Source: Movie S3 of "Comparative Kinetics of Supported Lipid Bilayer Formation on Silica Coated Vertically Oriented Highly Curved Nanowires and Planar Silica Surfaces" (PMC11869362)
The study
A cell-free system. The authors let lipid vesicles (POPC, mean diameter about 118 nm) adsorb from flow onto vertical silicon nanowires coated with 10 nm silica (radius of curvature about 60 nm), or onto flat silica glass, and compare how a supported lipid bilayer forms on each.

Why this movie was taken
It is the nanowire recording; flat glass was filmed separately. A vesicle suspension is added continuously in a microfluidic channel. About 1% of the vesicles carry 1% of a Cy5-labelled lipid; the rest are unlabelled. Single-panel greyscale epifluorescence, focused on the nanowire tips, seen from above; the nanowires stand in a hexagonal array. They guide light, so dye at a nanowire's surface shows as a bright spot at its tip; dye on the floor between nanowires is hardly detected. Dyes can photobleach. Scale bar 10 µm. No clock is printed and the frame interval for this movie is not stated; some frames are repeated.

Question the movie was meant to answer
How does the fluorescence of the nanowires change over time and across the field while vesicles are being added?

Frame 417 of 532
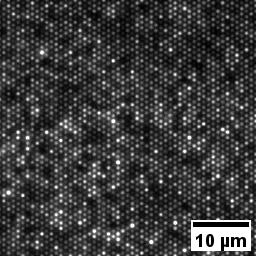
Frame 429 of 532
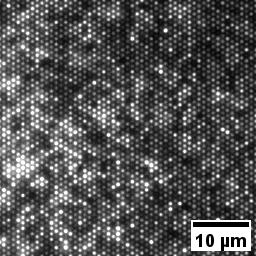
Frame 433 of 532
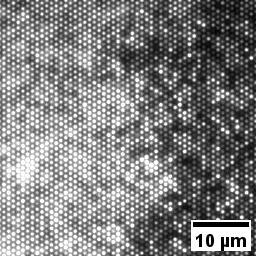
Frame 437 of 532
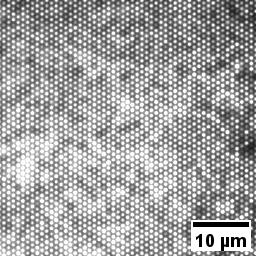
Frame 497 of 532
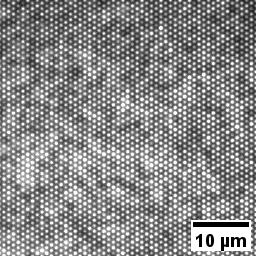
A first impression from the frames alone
Wires brighten about 2.5-fold within a few frames although few labelled vesicles had been arriving. The notes measure about a 2.5-fold rise in wire brightness, while labelled arrivals had fallen to about four wires per frame before the late rise. Wires behind the front do not dim to pay for those ahead, so a fixed pool of visible Cy5 is not simply being shared. Possible sources are: lipid moving closer to the silica and coupling better into the waveguide, Cy5 relieved of self-quenching as labelled lipid is diluted, dye already on the poorly detected floor moving onto shafts, or fresh lipid from outside the field. Each would change how brightness is read as lipid amount. Saturation makes the true gain uncertain.

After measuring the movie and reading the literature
Nanowires brighten sharply as the bilayer front passes
As a lipid bilayer front sweeps over the array, 2,063 of 2,226 nanowires brighten more than 1.5-fold, most within about three seconds; the authors already plot and explain this, and where the light comes from is not settled by these movies.

The cause cannot be tested with these movies, and one control came out against its simplest form. The brightening itself is secure.

As the bilayer spreads, 2,063 of 2,226 wires brighten more than 1.5-fold and 10 dim; at three times without a front the same measure gives 82, 137 and 0. Wires that never clip agree (220 of 258). The change moves as a ragged boundary, so it is not an exposure change, and a typical wire takes three frames for most of its rise. The exact ratio is uncertain: the movie gives 2.8, unclipped wires 2.3, local contrast 2.1, and the authors' own curve about 2.1.

Where does the light come from? By calculation, diffusion could bring only 2-4% of a bilayer's lipid in three seconds (flow not modelled). Import from outside the field should fade from the edge, and it does not. I therefore infer, at about 60%, that most of it is dye already on the surface becoming easier to see. The first reader's premise that few labelled vesicles were arriving holds in my step count (28 falling to about 6 per frame), but the authors' adsorption curve stays near-linear.

The paper already plots the jump (Fig 2c; Fig S4) and attributes it to dye nearing the guiding surface, plus less-bleached dye from the floor. Those are two of the reader's four ideas.

What speaks against optics alone is the authors' fixed-label nanowire movie. There bright wires scatter into many dim ones, but total light stays at 0.97-1.02 of its trend over 72 fits, and 0 of 800 blocks more than double, against 750 of 800 here. The authors plot a drop in wire signal (Fig 3c) and explain it by dye spreading. On flat silica, continuous label gives about 1.3-1.4 on a ramp and fixed label 1.09-1.30, so a modest proximity gain remains possible. Those fixed-label vesicles may already have flattened or bleached. This is one movie of each kind.

The nearest outside paper, PMC8631473, separates the same optical causes for single vesicles fusing to flat bilayers and finds little quenching at 1% of another dye; PMC11427787 calls quenching at 1% significant.

Verdict: real, striking, and already in the source paper. What is left is a caution about reading brightness as lipid amount, testable by lifetime imaging through the front with less label per vesicle.

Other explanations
Shares for the largest single contributor. (1) Floor dye, less bleached, joining wires: 28%. FOR floor (about 0.85 um2 per wire) is similar to wire area (0.93 um2). AGAINST S7 shows no gain though floor dye should be there; equal unbleached loading alone gives none. Untested. (2) Dye closer to the surface (authors' main cause): 25%. FOR coincidence with collapse, planar S4 also rises. AGAINST S7; and nominal 62-degree TIRF predicts only 1.13-1.21 for S4 (very angle-sensitive, polarisation ignored), less than the 1.3-1.4 seen on a ramp; S8's 1.09-1.30 is compatible with it. (3) Relief of self-quenching: 15%. FOR PMC11427787 states significant quenching at 1%; pre-bleached S7 dye should have little left. AGAINST PMC8631473 gives <=10% at 1 mol% of another dye; Cy5 untested. (4) Dye reorientation: 10%. Shown to matter in TIRF (PMC8631473), unmeasured here; S7 argues against. (5) Fresh labelled vesicles captured at the front: 12%. FOR both continuous-label movies rise more than both fixed-label movies; AGAINST the diffusion bound and no rise in arrivals ahead of the front. (6) Lateral import: 4%, against flat increment across x. (7) Display or exposure: excluded as cause by the spatial boundary, but distorts the ratio. Others 6%.

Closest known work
Nearest: PMC11869362 (source, opened), same movie, same rise, two of the reader's four causes (closer coupling, floor dye) given. Nearest outside: PMC8631473 (opened, passages): vesicles fusing into a planar bilayer brighten under TIRF, split into dequenching (<=10% at 1 mol% LR-PE), evanescent decay and polarisation; differs in being single fusion events on flat bilayers. PMC11427787 and PMC9986866 (opened, passages): concentration quenching in bilayers with other dyes, no vesicle collapse. PMC10934797, PMC7829981: seen as search openings only. Left as new: only the quantitative set-off of S3 against S7, one movie each.

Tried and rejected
Duplicates: only blank frames 2-20. Drift: none. Low-threshold arrival count: false positives after the front, replaced by 40-level steps with a down-step control. Measurements against or not helping my reading: S7 no jump; 58 of 800 S7 blocks do rise >1.5x, all unsaturated, and unsaturated blocks gain 1.05-1.10 depending on offset while saturated blocks fall to 0.60, consistent with redistribution; S8 does exceed its trend by 1.09-1.30, so a small proximity gain is allowed; local contrast gain in S3 is less than the raw tip gain (2.1 against 2.8), so part of the tip rise is shared haze or overlap; post-front fading (0.18-0.31%/frame) overlaps pre-front net decline (0.18-0.24%), giving no support to the floor idea; pre/post wire correlation 0.09 cannot separate additive from multiplicative gain. Clipped spots before the S7 front hide light, so its true gain is if anything lower.

